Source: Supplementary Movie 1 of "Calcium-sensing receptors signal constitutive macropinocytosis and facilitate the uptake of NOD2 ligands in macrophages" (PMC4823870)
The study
The authors compare macropinocytosis (actin-driven uptake of extracellular fluid into large vacuoles) that macrophages perform constitutively with that induced by growth factors. They count vacuoles filled with fluorescent 70 kDa dextran, and ask what signals each form needs.

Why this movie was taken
It is a check on the counting method, following vacuoles after a brief loading. Live human monocyte-derived macrophages were first given Alexa 647-labelled 10 kDa dextran for 1 h, then chased at 37°C, to label the late endosomal/lysosomal compartment (cyan, top panel). They then received rhodamine-labelled 70 kDa dextran for 1 min at 37°C with the growth factor M-CSF (200 ng/ml), to label newly formed macropinosomes (red, middle panel). The bottom panel is the merge. Cells were washed and imaged on a heated stage, one image every 30 s for 15 min (31 frames, no printed clock). Scale bar 10 µm.

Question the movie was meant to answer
What happens to the labelled macropinosomes over the 15 min after uptake, and how does their content relate to the late endosomal/lysosomal label?

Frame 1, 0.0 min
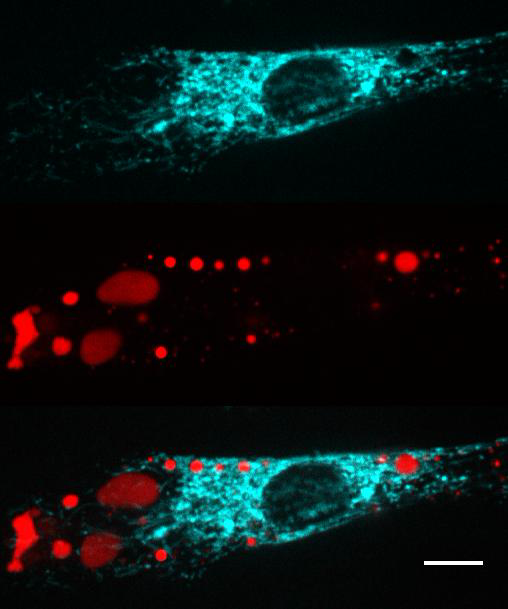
This is an elongated human macrophage carrying two generations of swallowed fluid. M-CSF drives actin-based ruffles that close over medium and trap it in macropinosomes, a uptake route macrophages also run constitutively. In other macrophage work, these vacuoles shrink by losing water and recycling membrane through tubules, exchange early for late endosomal identity, and then fuse with lysosomes. The 10 kDa dextran, already chased inward, marks that late endosomal/lysosomal destination, while the one-minute pulse of 70 kDa dextran marks a near-synchronous new cohort. The movie therefore asks whether the new vacuoles persist, shrink or fuse, and when the two cargoes meet.

At the start they are largely separate. The lysosomal compartment forms a dense, partly tubular network around the unlabelled nucleus and sends thin tubules into the broad end of the cell. The largest macropinosomes, up to about 10 µm long, lie in that peripheral region, with rounder ones of roughly 2–4 µm along the cell margins. Even those beside the network show little lysosomal dextran inside, so substantial mixing has not yet occurred. The two big vacuoles are dimmer than their smaller neighbours, so their cargo is more dilute; perhaps they incorporated unlabelled fluid, or the smaller ones have already concentrated theirs.

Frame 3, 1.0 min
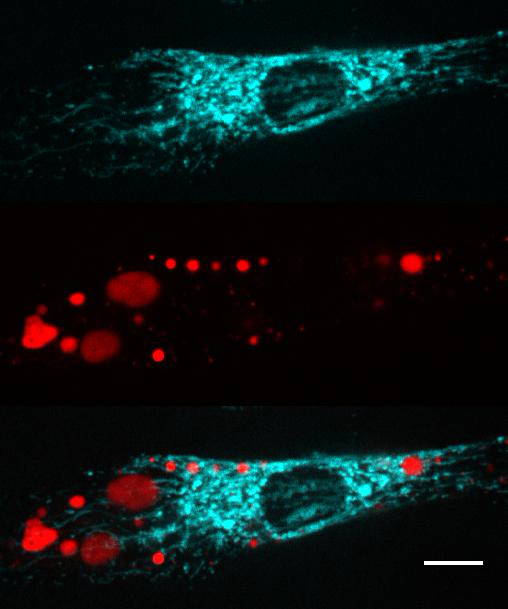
The youngest-looking macropinosomes are contracting and moving inward while staying separate from the lysosomal system. At the tip of the broad end, the irregular, bright compartment, at first about 10 µm long, draws into a compact body of about 6 µm; most of the change occurs in the first 30 s, when its lower lobe retracts, separates or leaves the focal plane. The upper large vacuole shortens from about 10.4 to 8.6 µm at an unchanged width of about 5.5 µm, so its outline loses roughly a sixth of its area. Two nearby vacuoles shift about 1 µm toward the nucleus. At the tip, rounding is what membrane tension would do once the actin that shaped a cup disassembles, though actin is not labelled here; a tight cluster of fusing vacuoles could look similar. In the upper vacuole, rounding at constant volume should widen the body as it shortens, so early fluid and membrane loss or a change in depth is more likely.

Lysosomal tubules now extend farther into this end and run along the large vacuoles, probably on microtubules. Contact is not yet mixing: the vacuole beyond the nucleus still excludes the 10 kDa dextran, and the marginal row remains nearly in place.

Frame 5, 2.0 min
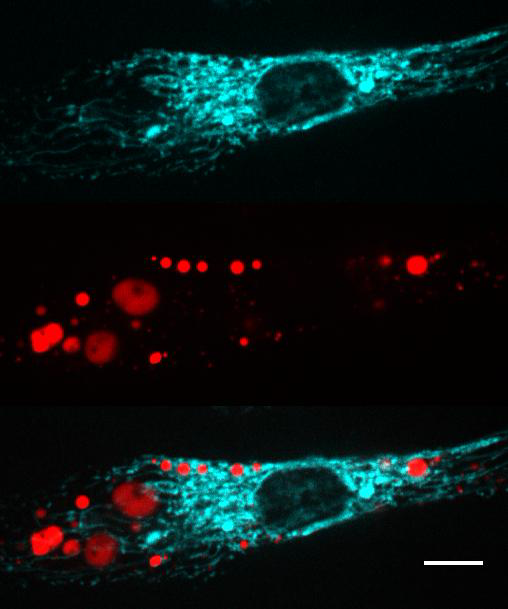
The large macropinosomes are becoming rounder and more compact while the lysosomal system moves in around them, still without clear mixing. The upper vacuole shortens from about 8.6 to 7.8 µm while becoming slightly wider, and the lower shortens by almost 1 µm. Both remain dim and brighten only a little, so there is not yet strong cargo concentration, and in the upper one relaxation toward a sphere now explains much of the change.

Lysosomal tubules now loop against the nuclear side of the upper vacuole, where a dark spot opens in its 70 kDa dextran. A pressed-in tubule or internal membrane could exclude the cargo there; the 10 kDa dextran does not spread through the lumen, so fusion is unproven.

The tip compartment takes on a pinched, two-lobed outline. Its 70 kDa signal runs unbroken across the waist, but it is too bright there to reveal a thin septum, so this may be two abutting vacuoles or one irregular vacuole still relaxing. It moves about 1.5 µm inward, whereas the marginal row, nearly steady earlier, slides 1–2 µm toward the broad end, so not all traffic is nucleus-bound. A small vacuole on the opposite margin elongates beside a tiny satellite, either budding or docking.

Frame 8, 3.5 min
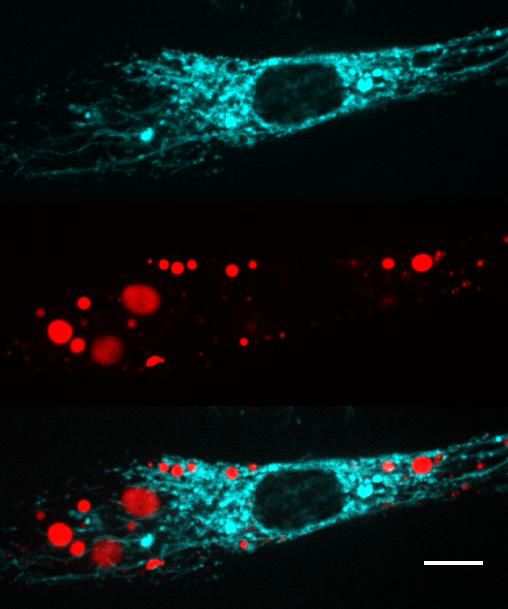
The tip compartment completes its change into a single sphere, either by fusion of two macropinosomes or by one irregular vacuole rounding up. Its notch is gone by 3.0 min and the sphere measures about 4.1 µm at 3.5 min. Two lobes of roughly 3.5 µm would pool into a sphere only slightly larger, but no dividing membrane was ever resolved and the outline smoothed continuously, so fusion is possible rather than shown. The body travels about 2 µm inward. On the margin nearby, the tiny satellite joins its partner by 2.5 min, favouring docking over budding, although the teardrop it forms could also be a tubule being pulled out.

The upper large vacuole falls from about 7.7 × 6.1 to 6.5 × 5.1 µm while its 70 kDa dextran brightens by about a quarter. Because both axes shrink, rounding alone no longer suffices, and rising brightness argues against the vacuole merely leaving focus; water and membrane loss probably contribute. Its dark spot closes, so the indentation was transient.

Lysosomes remain neighbours rather than obvious fusion partners: beyond the nucleus, their network outlines the large macropinosome as a dark hole. Overlap at a smaller vacuole there could be contact or out-of-focus signal.

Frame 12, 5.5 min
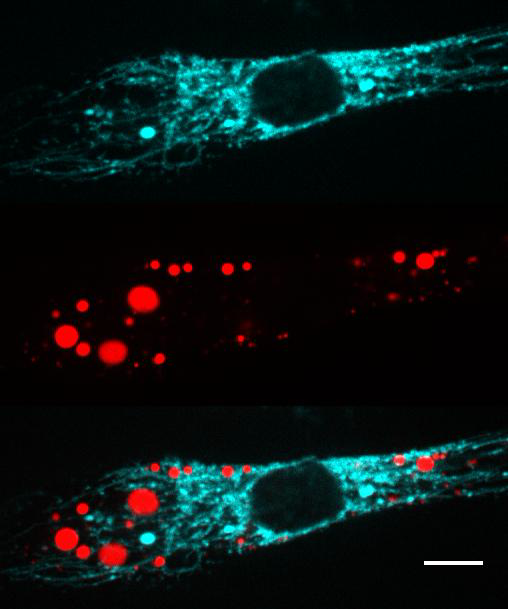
The two large macropinosomes are probably concentrating their cargo by losing water. From 3.5 to 5.5 min the upper one shrinks from about 6.5 × 5.2 to 5.2 × 4.8 µm, roughly a third of its volume if it is ellipsoidal, and the lower shrinks less, while 70 kDa dextran brightens in both until the upper one reaches the display limit. Mouse macrophage macropinosomes also shrink as their dextran brightens, and this needs luminal sodium and chloride (PMC9203271). Simple loss of focus would dim them, so the water-loss reading gains support. Lysosomal signal across the nucleus fades meanwhile, however, so the focal plane has probably shifted within the cell and part of the brightening may be refocusing. The sphere at the tip and its smaller, already bright neighbours barely change size, perhaps because they had condensed earlier.

The teardrop on the margin loses its tail by 5.0 min and rounds to about 2 µm, so the tail was a transient tubule that retracted or pinched off.

Lysosomal tubules reach farther along the broad end, and one curls into a loop about 6 µm across beside that vacuole. The large vacuoles there still exclude 10 kDa dextran. Beyond the nucleus, the largest vacuole also remains mostly dark inside, while a smaller one beside it keeps the overlap it has shown since the start, at one point as a rim. That pattern fits lysosomes pressed against it or lying over it better than progressive delivery.

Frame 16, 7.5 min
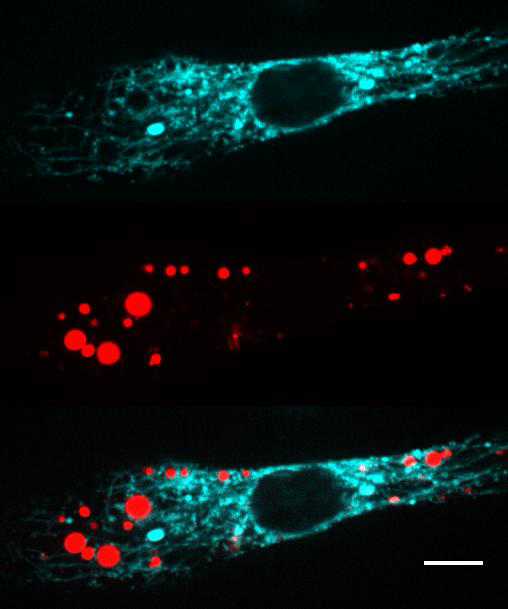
The largest macropinosomes are still condensing and now approach the size of the tip sphere. The upper one goes from about 5.2 × 4.8 to 4.5 µm across and the lower from about 5.1 × 4.2 to 4 µm, each losing perhaps a quarter of its volume, while both keep bright 70 kDa dextran and become nearly spherical. This fits continued water and membrane loss, although sharper focus may contribute. The tip sphere itself falls from about 4.0 to 3.7 µm, and vacuoles of the marginal row lose about a tenth of their diameter, so condensation is not confined to the big vacuoles.

The sphere moves about 1.5 µm inward and, with a smaller vacuole, closes up against the lower one. Their outlines remain distinct, so they may be docked but have not fused. The former teardrop gains tiny satellites, which could be docking or budding.

Lysosomal tubules surround the upper vacuole without filling it. Mixing is more plausible in small compartments. On the broad-end side of the nucleus, small 70 kDa puncta give way by 7.0 min to a fainter, diffuse patch overlapping lysosomal dextran. Beyond the nucleus, a vacuole of about 1 µm inside the network and a short rod near the margin both appear double-labelled by 7.0–7.5 min, the rod with more 10 kDa dextran than its surroundings. Overlap is not a one-way guide, however: the second-largest vacuole there carries overlap at 7.0 min and is largely clear of it at 7.5 min, as expected from lysosomes passing over it.

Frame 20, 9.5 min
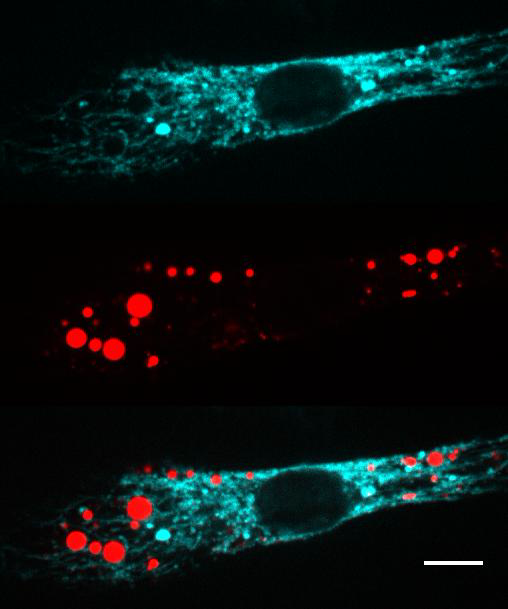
Condensation of the large macropinosomes slows but does not stop. Over these two minutes the upper one stays about 4.3–4.5 µm across and the lower loses only about 0.1 µm, yet the tip sphere continues from about 3.7 to 3.4 µm, roughly a fifth of its volume. The large vacuole beyond the nucleus also becomes smaller. Water loss may slow as the ion gradients driving it run down and concentrated solute resists further shrinkage. The three vacuoles at the tip do not fuse: the smaller one moves off the sphere toward the lower vacuole and gaps open, so their contact was at most transient tethering. Another small macropinosome, which a lysosome touches at 9.0 min, draws up against the upper vacuole by 9.5 min.

Lysosomal tubules now form a ring around the lower macropinosome as well, yet both large lumens still exclude 10 kDa dextran. Mixing still looks confined to small compartments. Beside the nucleus, the overlapping 70 kDa puncta fade and scatter along the margin by 9.5 min, as expected if cargo spreads into the lysosomal network, although departure from focus could look similar. The former teardrop gains satellites until 8.5 min, then most disappear, leaving budding or docking unresolved.

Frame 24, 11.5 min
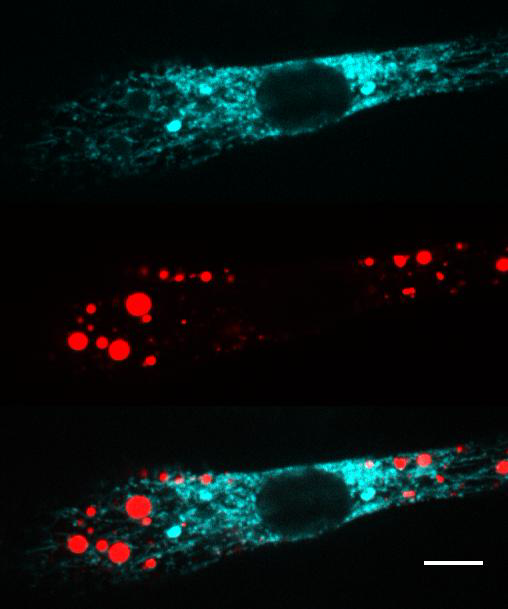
The large macropinosomes begin to admit lysosomal signal while still shrinking slowly. The upper one holds near 4.3 µm, and the lower one and the tip sphere lose 0.1–0.2 µm each, without fusing with one another. From about 10.5 min the 10 kDa signal in all three lumens starts to climb. By 11.5 min it is still faint, but in the upper and lower vacuoles it is roughly two to three times its earlier level above background. Lysosomal rings lose definition at the same time. A small macropinosome stays pressed against the upper vacuole and is becoming double-labelled, so it may be exchanging with lysosomes while tethered.

Beyond the nucleus, the lysosomal network thickens and the small vacuole embedded in it stays double-labelled. Its largest neighbour, earlier a dark hole in the network, gains diffuse 10 kDa signal from about 10.0 min until it nearly matches its surroundings. That suggests partial content exchange, but lysosomes lying above or below would look similar. In the marginal row, one vacuole becomes strongly double-labelled and starts to stretch by 11.0–11.5 min.

Vacuoles beyond the nucleus move 1–2 µm nucleusward, and another arrives from the far process at 11.0 min. The marginal row instead slides 1–3 µm toward the broad end, so traffic remains bidirectional, probably along microtubules.

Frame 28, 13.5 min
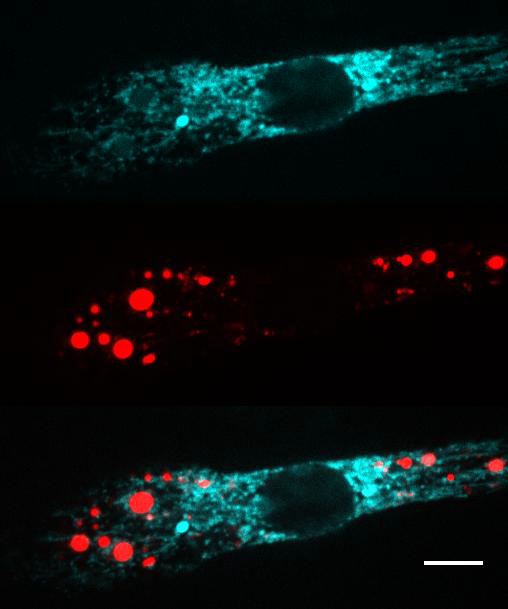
The large macropinosomes keep filling with lysosomal dextran while staying intact. The upper and lower ones, already brightening, roughly double their 10 kDa signal between 11.5 and 13.5 min and become even discs; the tip sphere gains less. All stay round and bright with 70 kDa dextran and lose only about 0.2–0.4 µm. Gradual filling without collapse suggests many brief or small fusions (kiss-and-run, which others have proposed for tubular endolysosomes and macropinosomes, PMC9203271) rather than full merger. Out-of-focus lysosomes could contribute. Spillover from concentrated rhodamine is unlikely to explain it, because the signal rises far more than the small loss of volume would concentrate the cargo, and a similarly bright 2 µm vacuole between the sphere and the lower one stays dark. Beyond the nucleus, the largest vacuole now holds more 10 kDa dextran than the network around it, which favours true content.

Smaller vacuoles change more. In the marginal row, the stretched, double-labelled one is reduced to faint fragments by 13.5 min, when its larger neighbour flattens and shows strong overlap. The double-labelled vacuole beyond the nucleus breaks into an irregular cluster. The small vacuole tethered to the upper one separates from it by 13.0 min, shrinking and strongly double-labelled. Short 70 kDa streaks also appear beside the lysosomal network, so cargo is probably moving into lysosomal tubules, with small vacuoles giving up their identity first.

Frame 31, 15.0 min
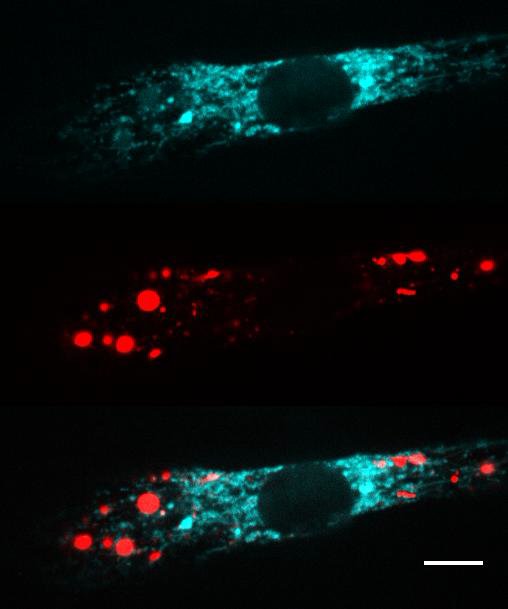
The large macropinosomes end the movie intact and partly mixed, while smaller ones are being remodelled within the lysosomal system. The upper and lower large vacuoles move about 1 µm and 0.5 µm inward, shrink slightly further, and keep their 10 kDa dextran. The tip sphere holds a weaker signal, about a third as strong, but it too is brighter inside than just outside. Because the signal follows the vacuole outlines, overlying lysosomes alone are a poor explanation. The small vacuole between the sphere and the lower one remains nearly free of 10 kDa dextran although it too is bright with 70 kDa cargo, so delivery differs between neighbours.

The flattened, double-labelled vacuole of the marginal row draws out into a streak about 4 µm long by 15.0 min, as if lysosomal tubules or motors were pulling it apart. Beyond the nucleus, two vacuoles close up from 14.0 min and lengthen into abutting lobes. One is strongly labelled with 10 kDa dextran and the other much less, so their contents have not mixed and they are docked rather than fused. A 3 µm rod of 70 kDa dextran persists nearby.

Over 15 min, then, the large vacuoles shrank, fastest early, and persisted as countable bodies. Their contents met the lysosomal label late and incompletely; several small vacuoles mixed sooner or more strongly.

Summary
M-CSF drives ruffling that traps medium in macropinosomes, which must then shrink, mature and meet the lysosomal system. At 0.0 min the new 70 kDa dextran vacuoles and the older 10 kDa compartment were largely separate. An irregular tip compartment became one sphere by 3.5 min, by fusion or by rounding up. The two largest, dim vacuoles rounded and shrank, the upper from about 10 µm long to 4.5 µm across by 7.5 min, while their dextran brightened, consistent with loss of water and membrane. Shrinkage then slowed but continued: by 15.0 min the upper vacuole was about 3.8 µm, the lower 3.1–3.4 µm and the tip sphere 2.9 µm. Lysosomal tubules reached and encircled them, and from about 10.5 min 10 kDa signal rose gradually inside all three, least in the sphere. Some smaller vacuoles overlapped with lysosomal dextran sooner: on both sides of the nucleus by about 7.0–7.5 min and in the marginal row by 11.0 min. Some then fragmented or stretched into streaks, whereas others stayed free of it. Traffic ran both ways, though the large vacuoles at the broad end moved slightly inward.

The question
The movie answers partly. The labelled macropinosomes persist: the large ones shrink fastest before 7.5 min, more slowly afterwards, and remain distinct at 15.0 min (compare 0.0, 7.5 and 15.0 min). No fusion between large ones is unequivocal (the candidate is at 2.0–3.0 min), and docked neighbours separate or keep different contents (7.5–9.5 and 14.0–15.0 min). Counts in the first minutes should therefore reflect uptake reasonably well, although small vacuoles are harder to follow later. Contents are mostly separate early and overlap increasingly but incompletely from about 10.5 min (11.5–15.0 min). This timing resembles mouse macrophages, in which a lysosomal protein, absent for about 10 min, is on macropinosomes at 15 min, probably through lysosome fusion (PMC9203271). The movie does not prove fusion: overlap at one vacuole beyond the nucleus came and went by 7.5 min, as overlying lysosomes would. The 70 kDa display is clipped in most vacuoles, and focus shifts early. It shows one cell in what appears to be one plane, without membrane markers, and nothing of vacuoles after 15 min.

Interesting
1. After their fast early phase, the upper and lower vacuoles shrink at close to the rate of the tip sphere, all about 0.1 µm of diameter per minute, instead of stopping at a common size. A steady loss of radius is what a fixed water flux per unit of membrane would give. The continued shrinkage is fairly certain, though focus and dimming may add to it; the cause is a guess. Z-stacks with unsaturated dextran intensity, with block of the TPC or ASOR channels that drive macropinosome shrinkage in mouse macrophages (PMC9203271), would test it.

2. The upper and lower large vacuoles gain clear 10 kDa signal while keeping their shape and 70 kDa dextran, the tip sphere gains about a third as much, and a 2 µm vacuole between the sphere and the lower vacuole gains almost none. Delivery may depend on local tubule contact or on vacuole age, and narrow, transient fusion pores might pass small cargo selectively. The difference is moderately certain, the explanation weak. Swapping dextran sizes and dyes, with single-label controls and LAMP1 imaging, would test this.

3. One very bright lysosomal body drifts about 2 µm outward until 3.5 min, then about 7 µm nucleusward, yet shows no clear 70 kDa dextran by 15.0 min. Some lysosomes may be storage bodies that fuse poorly, or it may simply need longer. The exclusion is moderately certain, the explanation weak. Longer chases with pH and cathepsin probes would help.

